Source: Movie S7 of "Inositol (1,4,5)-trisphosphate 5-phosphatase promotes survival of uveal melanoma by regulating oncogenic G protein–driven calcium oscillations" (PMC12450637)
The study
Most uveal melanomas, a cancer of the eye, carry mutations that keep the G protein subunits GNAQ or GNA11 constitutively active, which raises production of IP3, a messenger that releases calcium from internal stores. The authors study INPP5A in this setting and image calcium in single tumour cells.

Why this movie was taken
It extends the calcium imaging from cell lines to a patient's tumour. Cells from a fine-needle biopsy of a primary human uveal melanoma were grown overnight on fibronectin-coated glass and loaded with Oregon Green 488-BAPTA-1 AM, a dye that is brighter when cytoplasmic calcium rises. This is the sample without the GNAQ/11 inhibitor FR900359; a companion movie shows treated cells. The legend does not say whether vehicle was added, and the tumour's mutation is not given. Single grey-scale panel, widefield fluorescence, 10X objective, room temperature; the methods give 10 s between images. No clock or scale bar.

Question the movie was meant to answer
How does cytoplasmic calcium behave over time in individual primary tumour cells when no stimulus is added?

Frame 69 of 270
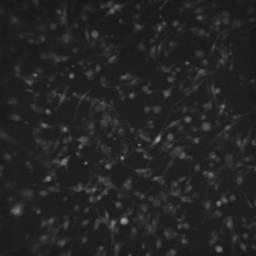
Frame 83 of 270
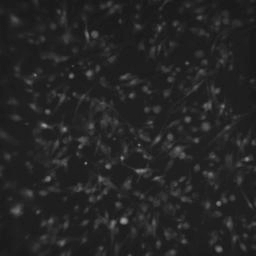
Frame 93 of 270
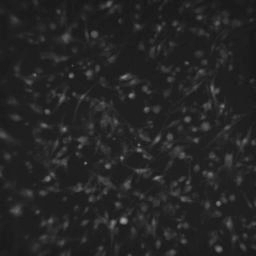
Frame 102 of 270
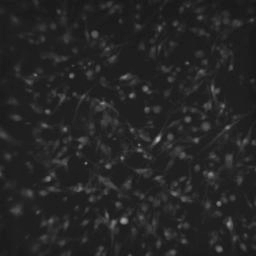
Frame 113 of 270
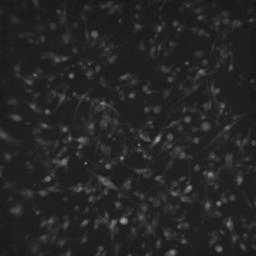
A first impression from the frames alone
Intervals between calcium rises seem to shorten within many repeating cells. Seen: the upper-left spindle has gaps of about 4.5, 4 and 3.5 min; the large spindle about 9 then 6; the curved-process cell about 11 then under 8. In the sheets, the spindle left of the bottom pair is bright near frames 47-54, 100, 141-153, 185-193 and 223. The rounded cell right of centre is bright near 120, 170, 216 and 246, and appears weaker late. Most of these gaps shrink. Exceptions are the compact central cell (about 7, 8, 6) and the elongated left cell. Inference: IP3 level, store loading or calcium entry may drift upward in each cell, so the recovery period shortens without synchronising the cells. This would add frequency drift to the recruitment already noted. Caveat: a finite recording selects shorter late gaps, and onsets read from sampled frames are approximate.

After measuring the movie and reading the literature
Calcium pulses in tumour cells come somewhat faster
In one dish of cells from one patient's eye tumour, 64 of 90 repeatedly firing cells had a shorter last than first complete gap between calcium pulses over 30 minutes (typically about 20% shorter; 56 of 90 when the unfinished last gap is counted), but the cause is untested and the effect was not clearly seen in the best comparable movie.

What is missing comes first. The cause cannot be tested with these movies, there is no second untreated tumour dish, and the best comparable movie, untreated MP46, shows no clear effect (25 of 45 cells shorten, p = 0.29; 14 against 11).

In the tumour movie itself the observation holds. After removing repeated frames I timed the upstrokes of single cells. Of 90 cells with at least two complete gaps between transients, the last was shorter than the first in 64 and longer in 26, median ratio 0.79, permutation p = 0.001. A filter against neighbours gave 57 of 80; the strictest detector 30 against 14, ratio 0.85. The spindle beside the bottom pair (5.5, 5.0, 4.7, 4.3 min) and the rounded cell (5.5, 4.4, 3.9) match the reader; the upper-left spindle (5.5, 7.1, 5.7) does not.

A finite movie does not explain it: a renewal simulation gives about half shortening, against 71%. Counting unfinished last gaps leaves 56 of 90 (p = 0.026), and a censoring-aware model gives a hazard ratio of 1.08 per event against a null of 0.88-1.03. But a steady drift is not established: without the first gap, 37 of 62 cells shorten, p = 0.08, and no other setting reaches significance.

The transients change too. Duration falls to 0.83, amplitude to 0.76, and the quiet recovery to 0.79. Only 6 of 147 cells fired first within 3 min; half had not begun by 10.7 min, and MP46 was similar. The recording starts in a preparation that is still settling, which is my preferred but unproven explanation.

Rising IP3 remains possible. Against it, in the INPP5A-inhibitor movie firing is fast at once and then slows (35 of 97 shorten). Dye loss does not predict shortening (rho 0.10), but that test is weak because the background rose. Position in the field does not predict it either (p = 0.10). The inhibitor-treated tumour had five or six serial cells, too few.

Figure 5 plots mean rates and one trace without a steady trend; Figures 4 and 6 and the supplement add nothing on this. The nearest paper, PMC12373179, already treats drifting intervals in HEK cells as a nuisance to remove. What remains is one modest case in one dish, and a caution: a mean rate depends on which part of the recording is used.

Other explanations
1. Rising IP3, calcium entry or IP3-receptor sensitivity (the reader's view), about 25%. FOR: quiet recovery shortens in 63 of 90 cells; the paper treats higher frequency as diagnostic of IP3 and reports smaller, more frequent spikes after INPP5A inhibition. AGAINST: in the inhibitor movie firing is fast at once and then slows (35 of 97 shorten), and amplitude falls. Direct test not available.
2. Loss of the calcium-binding dye, reducing buffering, about 20%. FOR: dish background rises; pre-spike signal falls in 76 of 90 cells; BAPTA-type dyes can alter spiking (PMC2835761). AGAINST: signal loss does not predict shortening (rho 0.10, p 0.36), and 11 of 14 cells with no measured fall shorten. This test is weak: a fixed background of 25 was subtracted while the true background rose, so dye loss is underestimated. MP46 also visibly loses signal without clear shortening.
3. Briefer transients alone: not sufficient, because the quiet interval also falls.
4. Finite-window selection, missed events or crosstalk, about 5%: simulation, Cox, several detectors and a spatial filter keep the trend, though smaller in the strictest.
5. Field clock against a cell's own history: not separated. First gaps of late starters are longer than contemporaneous later gaps of other cells (6.66 against 4.04 min, 39 and 79 gaps), but late starters may simply be slower (rho 0.33).
6. Mixture, about 5%.

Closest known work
PMC12373179 (opened), nearest: HEK293 spiking under carbachol; states that desensitisation and other slow processes change average intervals during a train, so trains are cut into stationary segments and linear trends removed. Same: drift of IP3-driven spike intervals is a recognised nuisance. Different: agonist-driven; one cited example lengthens (76 to 134 s). What is left as new: the direction and size of drift in unstimulated cells of one uveal melanoma.
PMC12450637 (source, opened): same movie, mean rates only.
PMC2835761 (opened): BAPTA-based dyes induce calcium spikes in SCN neurons; a dye caution, no time trend in the passages read.
PMC10965444 (opened): INPP5A loss raises calcium signal in GNAQ/11-mutant lines; no interval analysis in the passages found.
PMC2917103 (not opened, abstract only): calcium oscillations as random spike sequences.

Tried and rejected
Duplicate frames removed. A black frame near 15.8 min in the MP46 movie made false events and was replaced; the a check MP46 count predates this. Drift negligible. Censoring: simulation, open-gap count, Cox. Crosstalk: spatial filter. Dye loss: no correlation, weak test. Field position: no significant correlation. Event number and clock time are collinear within cells; the joint fit (time -0.028/min, event +0.036) is not interpreted. Regression on start time has a built-in negative null (-0.005/min; observed -0.019). In a check the ratio, slope and permutation p for main and MP46 are invalid (zero gaps); only sign counts are used. A check gave no output. mmc3 was not used as an FR control because it oscillates against Fig. 4E; it may be another file, which is inference.

